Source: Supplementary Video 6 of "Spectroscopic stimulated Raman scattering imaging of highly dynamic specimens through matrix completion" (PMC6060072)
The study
The authors speed up label-free chemical imaging by measuring only about 20% of the pixels in each spectroscopic SRS stack along a pseudo-random scan path, then computing spectra and concentration maps from them. They test it on microbeads and living fungal cells.

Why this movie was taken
It is the time series for the fungal test. Living, unlabelled Candida albicans (strain number 55) lie in a droplet sealed on a coverslip (PBS in the methods and figure legend; "growth medium" in the text). There are no dyes: colours are computed maps of four components, which the paper calls nucleus, cytoplasm, lipids and medium. The available text gives no colour key. Single panel; six consecutive stacks (200 x 200 pixels, 50 spectral frames), 0.8 s each, with the clock printed from 0.8 to 4.8 s; many file frames are repeats. The bar is unlabelled; it is 10 µm in the matching figure.

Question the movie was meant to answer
Over a few seconds, what, if anything, changes in the cells and in the mapped components, and how well can the components be told apart?

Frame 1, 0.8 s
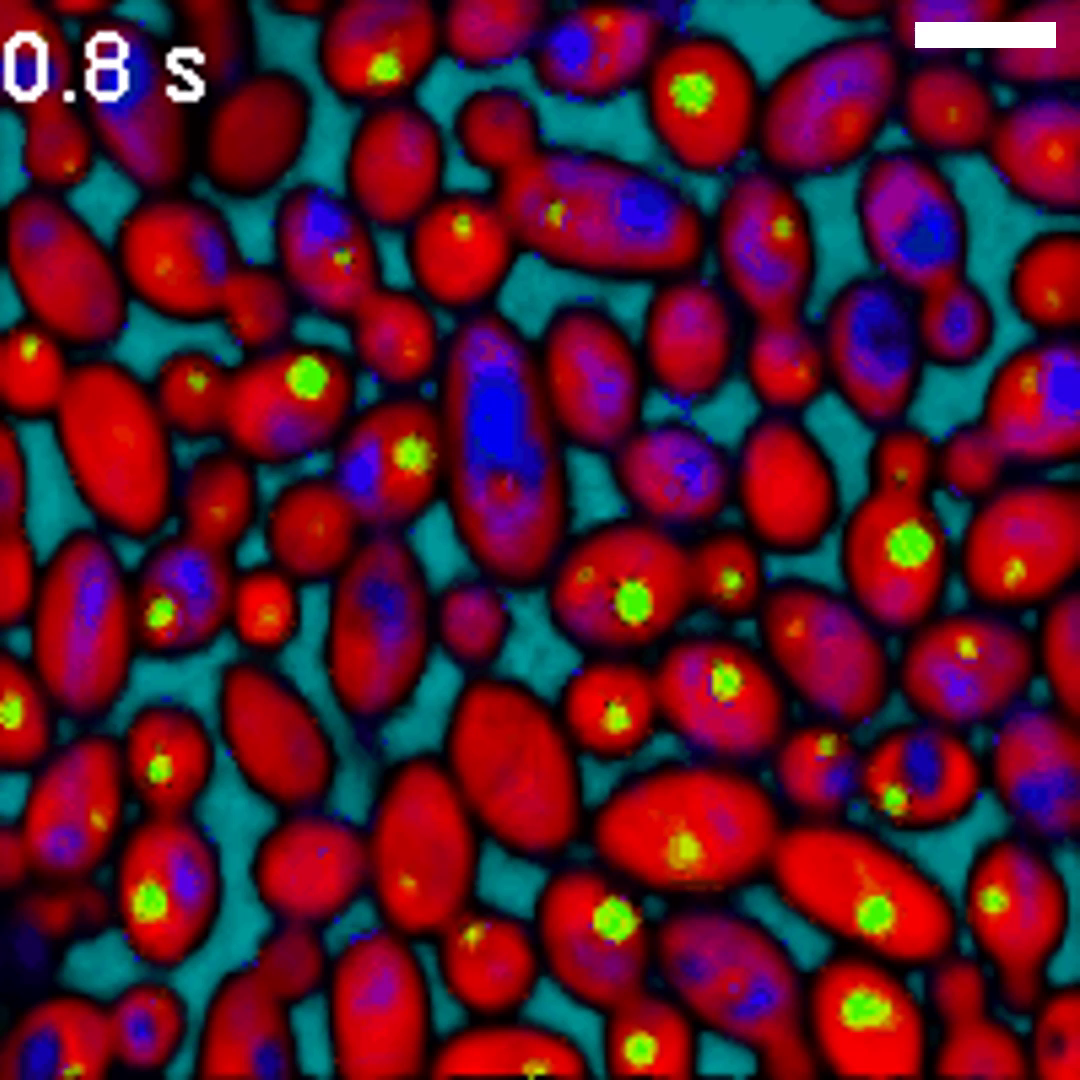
These are Candida albicans cells in the yeast form: ovoid to elongated, walled cells, several joined to a smaller partner as if budding, with no hyphae in view. Cytoplasm rich in protein fills most of each cell. Many cells hold one or two compact, round deposits, up to 2-3 µm across, best read as lipid droplets, where yeasts store triacylglycerols and sterol esters as an energy and membrane reserve. Cells without one may simply carry it outside this optical section.

The component mapped as patches inside cells is probably what the paper calls nucleus, but I would hold that loosely. In the long central cell it stretches over much of the length, large for a yeast nucleus, and elsewhere its core is dim, so a water-rich vacuole is a real alternative. Its scattered pixels at cell edges and in the medium are probably unmixing errors where signal is weak.

Chemical vibrations supply the contrast, so the experiment asks whether these compartments can be separated, and followed, in unlabelled living cells. Neighbours already differ widely in droplet size and patch extent, suggesting different ages or metabolic states. Budding takes over an hour, so within 4.8 s only organelle jostling or drift is likely; one frame cannot show whether any cell is active.

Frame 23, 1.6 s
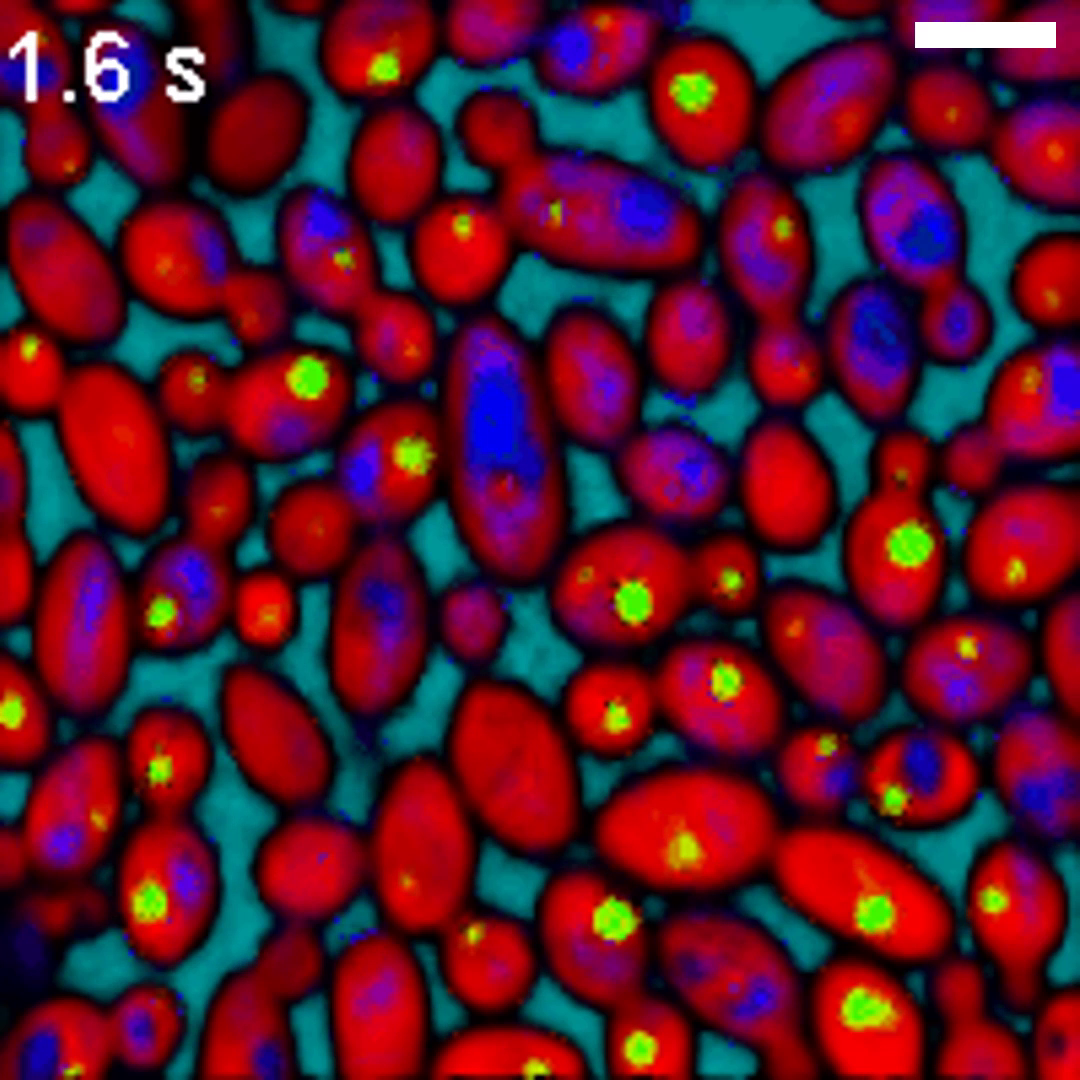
The cells and their lipid stores hold still over this 0.8 s, while the contents of a few intracellular patches appear to rearrange. Every mother-bud pair keeps its outline, and the lipid droplets stay put to within about a pixel (roughly 0.4 µm). That is expected for micrometre-sized bodies in crowded cytoplasm and rules out noticeable drift of the cells.

The clearest change is in two neighbouring cells. In the unbudded one, the dim core of the patch has partly filled in and changed shape; in the budded one beside it, patch signal has spread into the half away from the bud. A nucleus would hardly remodel this fast, so this modestly favours a fluid vacuole, where yeasts often carry small granules jiggling by Brownian motion. That is a guess: no granule is resolved, and noise, or motion during a stack that scrambles the spectra, could also reassign pixels. Later stacks must show whether it continues.

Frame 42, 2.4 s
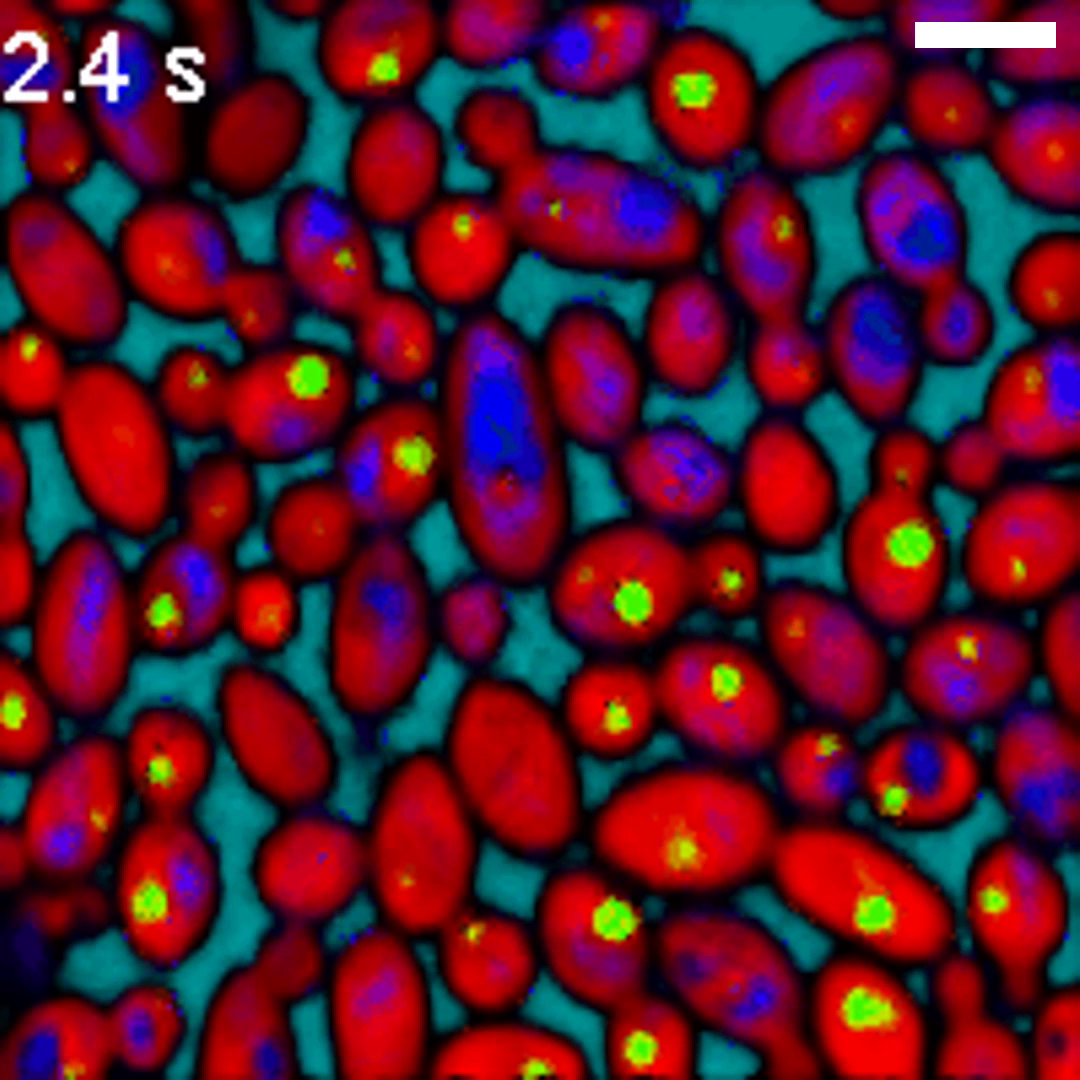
Internal rearrangement continues in a few cells, while cell outlines, buds and large lipid droplets again stay nearly in place; most cells move less than 0.1 µm and a few about 0.25 µm. The clearest new case is the small ovoid cell beside the long central one: its fairly compact patch breaks into a mottled, streaky pattern with no change in the cell's outline. The unbudded cell that changed earlier changes again, its dim core filling in further, whereas its budded neighbour now largely holds its pattern. In the long cell, a small dim streak within the patch lengthens.

Such local, irregular change fits a fluid vacuole better than a nucleus being rebuilt. In watery fluid, a submicrometre granule could diffuse a micrometre or two in 0.8 s, while large droplets in crowded cytoplasm would barely move. But motion that fast would also blur spectra within one stack, and noise could flip pixels where two components match almost equally well. The map also shows the patch in only a few coarse steps, so a small change in mixture can look like a sharp streak. The mottling therefore may not trace real structures, and nothing here shows growth or lipid turnover.

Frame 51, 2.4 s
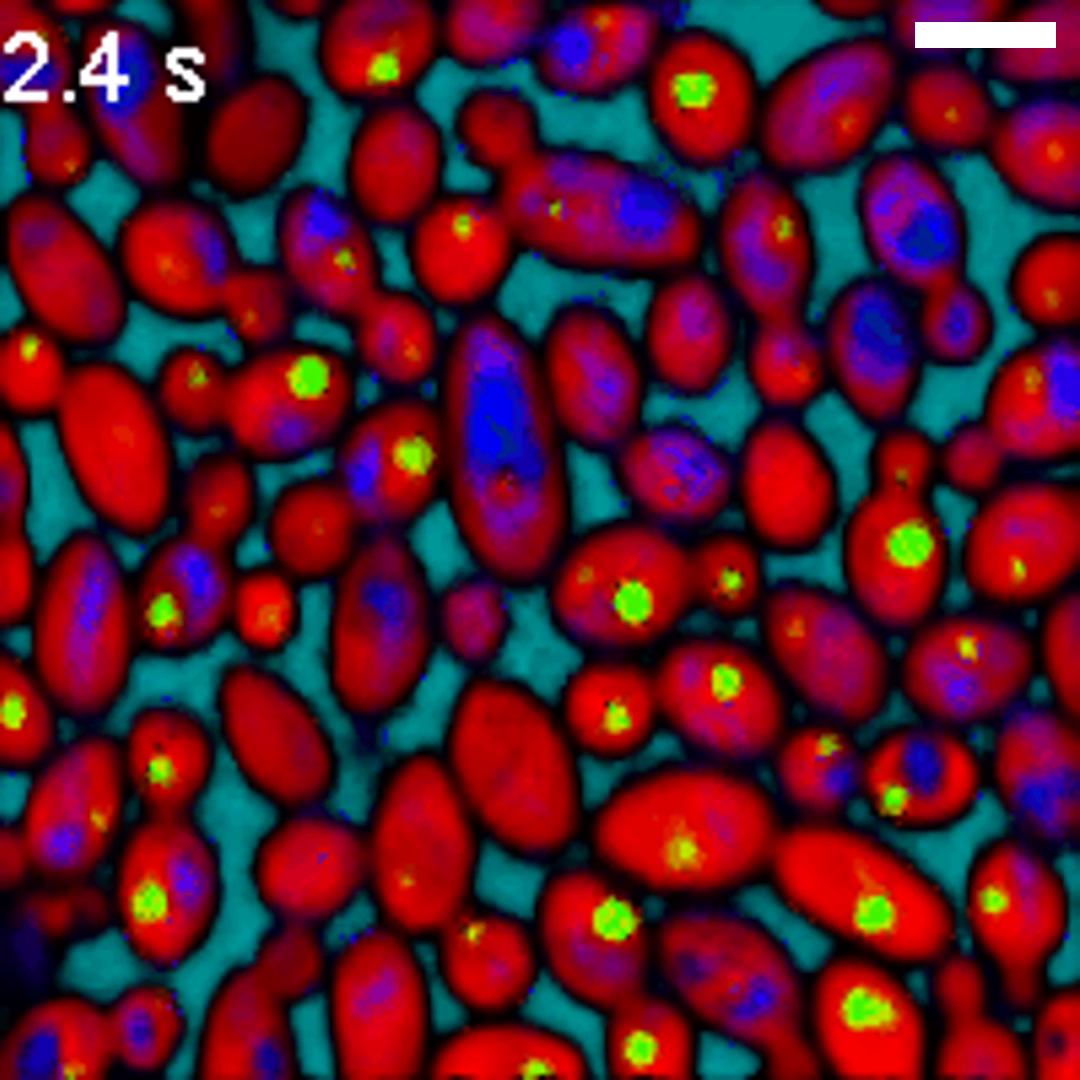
The cells show nothing new here: the clock still reads 2.4 s and this is the same stack repeated, so no biological time has passed. The unchanged mottling in the small ovoid cell therefore does not mean its contents have settled, and it says nothing for or against a fluid vacuole. Only the next stack can test that.

The map does show how separable the compartments are at one moment. In several cells, the lipid droplet and the disputed nucleus-or-vacuole patch lie in different parts of the same cell with cytoplasm between them, so the lipid signal is clearly distinct. The patch instead grades into cytoplasm in many cells, so its boundary is the less certain one. That could reflect a compartment partly above or below the optical section, or two similar spectra sharing a pixel.

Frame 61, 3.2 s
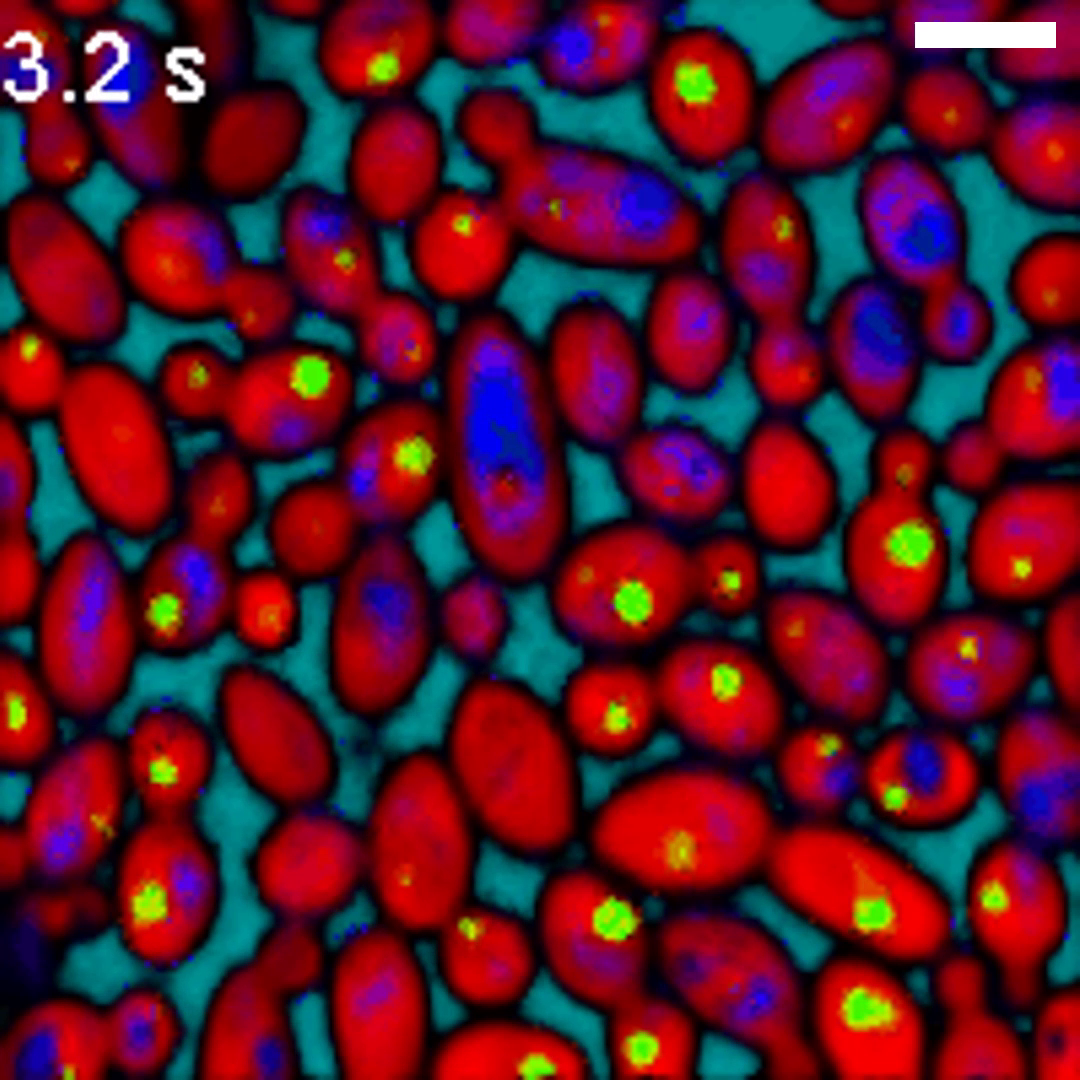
The cells jostle slightly against one another, and the contents of several change with them. Outlines and bud joints persist, but this is the liveliest interval so far: about one cell in ten moves more than 0.2 µm, and one near the edge of the field moves about half a micrometre. Neighbours move by different amounts while others stay put, so this is local nudging, perhaps by slow flow or settling in the droplet, not drift of the whole sample.

That motion gives the internal changes a simpler explanation. In the small ovoid cell, the mottling becomes coarser as patch signal falls by about 13% and cytoplasm rises slightly. Among the budding cells above and to the left of the long one, a mother's patch shrinks by about 40% in area at the pole opposite its bud, while patch signal in the bud rises by about half. Transfer through the neck is unproven: cells tilting through the optical section would do the same. Granules moving in fluid or misassigned pixels remain possible, so these changes do not by themselves identify the patch as a vacuole. In the long cell, the dim streak widens but the patch as a whole barely changes.

Most lipid droplets hold still. One in a round cell shifts about half a micrometre, and another near the edge of the field moves partly with its cell. Passive movement is enough; lipid turnover is not shown.

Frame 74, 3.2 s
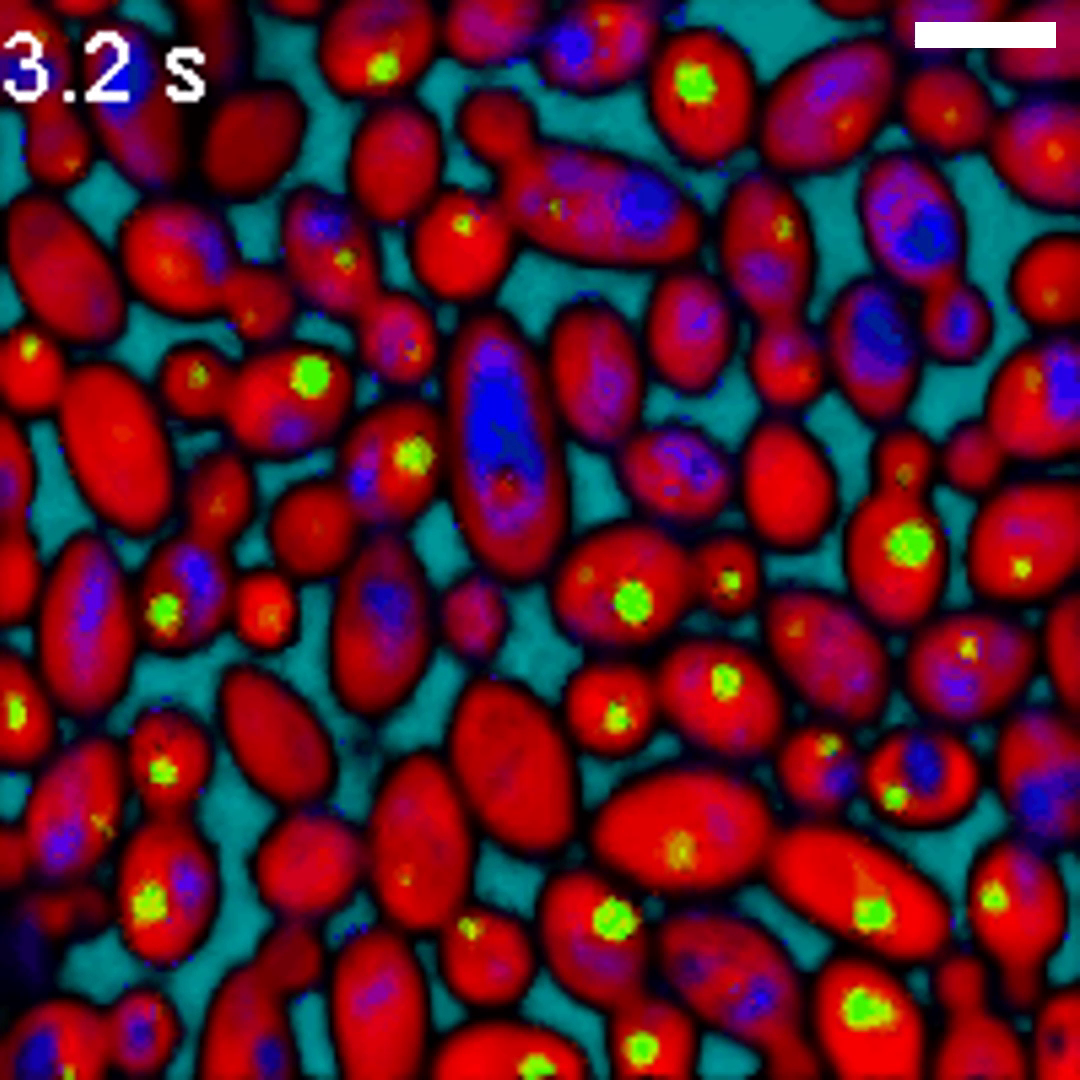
The cells show nothing new: the clock still reads 3.2 s and the same stack is repeated, so no biological time has passed. The unchanged droplets and patches do not show that the contents have stopped moving.

The long central cell does offer one structural clue in this stack. Its large patch surrounds a small island, roughly 1-2 µm across, mapped mostly as dim cytoplasm. A protein-rich body inside a vacuole, or cytoplasm pressing into one, could look like this, but so could a nucleolus in a nucleus or a few misassigned pixels, so the island does not settle what the patch is. If later stacks show it wandering within the patch, a fluid compartment becomes more likely; if it stays fixed, a stable structure does.

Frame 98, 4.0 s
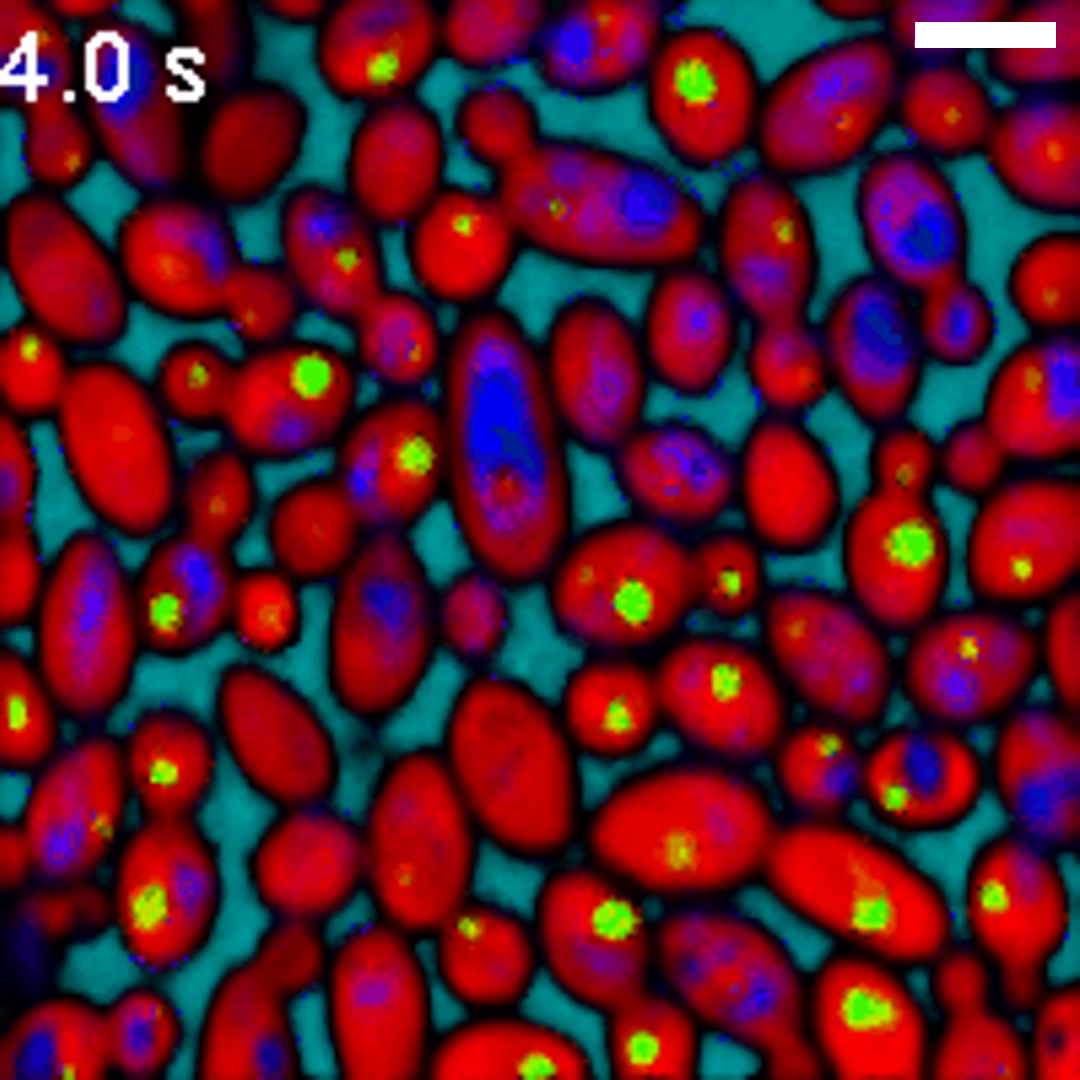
The cells again keep their outlines and bud joints while a few inner compartments shift. In the long central cell, the island within the patch stays put to about a pixel, though its dim core partly fills in. A free body that size in watery fluid would probably wander about a micrometre in 0.8 s, so this favours something anchored: cytoplasm pressing into a vacuole, or a nucleolus in a nucleus. One interval cannot decide.

Lipid stays clearly separable. In the mother of one mother-bud pair, the deposit lengthens from nearly round to an oblique oval. Surface tension keeps a single droplet round, so this is probably a cluster of touching droplets shifting or tilting, or motion during the stack, rather than lipid being made.

The small ovoid cell's mottling changes only slightly. In an unbudded cell near the lower edge, an elongated patch becomes more compact, which suits movement through the optical section as well as a change of shape.

